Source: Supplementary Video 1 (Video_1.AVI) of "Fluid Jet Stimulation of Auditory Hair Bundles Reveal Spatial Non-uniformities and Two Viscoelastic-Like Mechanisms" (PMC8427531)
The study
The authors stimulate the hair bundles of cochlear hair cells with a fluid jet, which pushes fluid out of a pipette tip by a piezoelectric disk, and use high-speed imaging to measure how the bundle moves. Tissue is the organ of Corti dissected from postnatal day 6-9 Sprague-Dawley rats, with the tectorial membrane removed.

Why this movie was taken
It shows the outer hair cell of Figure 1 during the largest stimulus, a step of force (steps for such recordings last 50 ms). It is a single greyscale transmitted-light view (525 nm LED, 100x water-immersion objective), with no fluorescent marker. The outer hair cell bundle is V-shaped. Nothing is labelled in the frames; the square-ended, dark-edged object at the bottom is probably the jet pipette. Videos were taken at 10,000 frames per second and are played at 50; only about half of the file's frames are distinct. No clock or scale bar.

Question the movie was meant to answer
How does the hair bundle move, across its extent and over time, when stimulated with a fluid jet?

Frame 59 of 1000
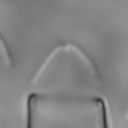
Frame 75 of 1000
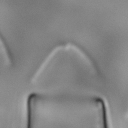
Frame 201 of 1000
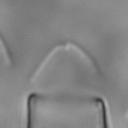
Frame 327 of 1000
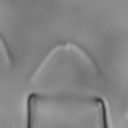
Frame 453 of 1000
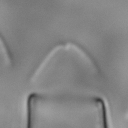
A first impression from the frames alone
The bundle splays under the jet: arms swing outward more than the vertex advances. Seen: the V widens at onset, stays wider through the step and narrows at recoil. The better-focused arm moves about twice as far across its own line as the vertex, while the pipette and the neighbouring bundle stay still. Inference: a uniform forward translation as large as the vertex's would move each oblique arm less across its line, not more, so the stereocilia cannot all be moving by one common vector. Either the flow diverges around the V or lateral links couple the arms imperfectly. This matters because one displacement measured at the vertex would not describe the whole bundle, and transduction channels could open unevenly.

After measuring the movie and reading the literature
Fluid jet splays the V-shaped hair bundle
In this one hair cell a fluid jet swings both arms of the V-shaped bundle outward about one and a half to two times as far as its tip moves forward, which is what the authors of the movie already reported for this same cell.

The cause of the splay cannot be tested in this movie: no flow is visible and only one step on one cell is shown. The other movie, from an inner hair cell, does not repeat the pattern (0 of 1). What can be tested is whether the V moves forward as one piece, and it does not.

At the end of the step the left arm has moved 2.4-2.75 px across its own line, the right arm 2.05-2.6 px, and the vertex 1.5 px, with rest noise below 0.05 px. All 30 contour points on the arms exceed the vertex, as do both arms in 37 of 37 single frames sampled. The arms move in opposite lateral directions. The pipette corners are still and the neighbouring bundle nearly so.

The reader's geometric argument holds. A synthetic forward shift of 1.5 px gives 1.53 px at the vertex but 0.54-0.93 px on the arms. The arms lose contrast, so I matched blur to that loss point by point; 30 of 30 arm points still exceed the prediction. Two points just right of the vertex move slightly less than it, the right lower arm is poorly defined, and motion along the arms is poorly constrained.

In the inner hair cell, motion across the nearly straight row is 0.77-1.12 of its centre, lowest at the ends, although its stereocilia do fan apart sideways. So I claim the arm excess for this outer hair cell only; the wider claim rests on the paper's 29 cells.

The paper already reports all of this. Its abstract names splaying, its text cites this video for it, and Figure 1 plots this cell by perpendicular tracking, including the more than two-fold effect on activation curves. Most of the reader's proposed checks were done: pipette size, dye flow and modelled pressure, a flexible fibre, and BAPTA. Figures 6, 7 and 9 concern creep.

Of the two explanations offered, flow is the better supported, by inference: the bundle is a barrier, pressure is mainly perpendicular to it and higher at its edges. Two things sit less well with it. The modelled pressure excess looks smaller than the motion excess, and the fibre examples show force turned mainly to the right rather than outward on both sides. Links contribute, but modelled lateral links increase splay by only about 5%, and BAPTA, which also cuts tip links, reduces it without abolishing it.

The observation was real and well read. It is not new.

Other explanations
1. One common translation seen on oblique lines: predicts 0.54-0.93 px on the arms, observed 2.05-2.75; 30 of 30 arm points above it. <1%.
2. Focus or contrast artefact as the whole effect: contrast does fall, but contrast-matched blur does not reproduce the excess at any of 30 arm points. 2%. Simple Gaussian blur is not true optical defocus or tilt, so exact values remain soft, mainly on the right lower arm.
3. Pipette, stage or tissue motion: pipette and neighbour nearly still. <1%.
4. Links as main cause: for, BAPTA lowered the ratio in the paper (n = 6; perpendicular about 1.6 to 1.35, read by eye); against, splay persists after BAPTA and modelled lateral links give only a 5.5% spread. BAPTA also cuts tip links, so it does not isolate lateral links. The reader's "imperfect lateral links" is not directly supported: in the paper links raise rather than lower the non-uniformity. About 8%.
5. Uneven compliance, height or tilt of edge stereocilia as main cause: not testable here. About 9%.

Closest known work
PMC8427531 (the source, opened): same cell, same measurement, same conclusion; nothing of substance left as new. PMC8357788 (opened, passages only): IHC stereocilia of adult mouse move non-uniformly in magnitude and phase under stapes stimulation; same theme of incoherence, different cell type and stimulus, tectorial membrane intact. Langer 2001, Nam 2015, Karavitaki 2013 and Scharr & Ricci 2018 were seen only as citations there, not opened.

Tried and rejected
Common translation, blur, contrast-matched blur, pipette or neighbour motion, and rest noise were each tested as the cause and rejected. Ridge-peak tracking failed on the low right arm (aberrant values) and points beyond index 37 were dropped. Generalising arms-over-vertex to the inner hair cell was tried and came out against. A timing difference between segments was small and of opposite sign on the two arms. Not possible with these files: jet position, pipette width, force series, flow beads, stiff probe, link weakening in this cell.

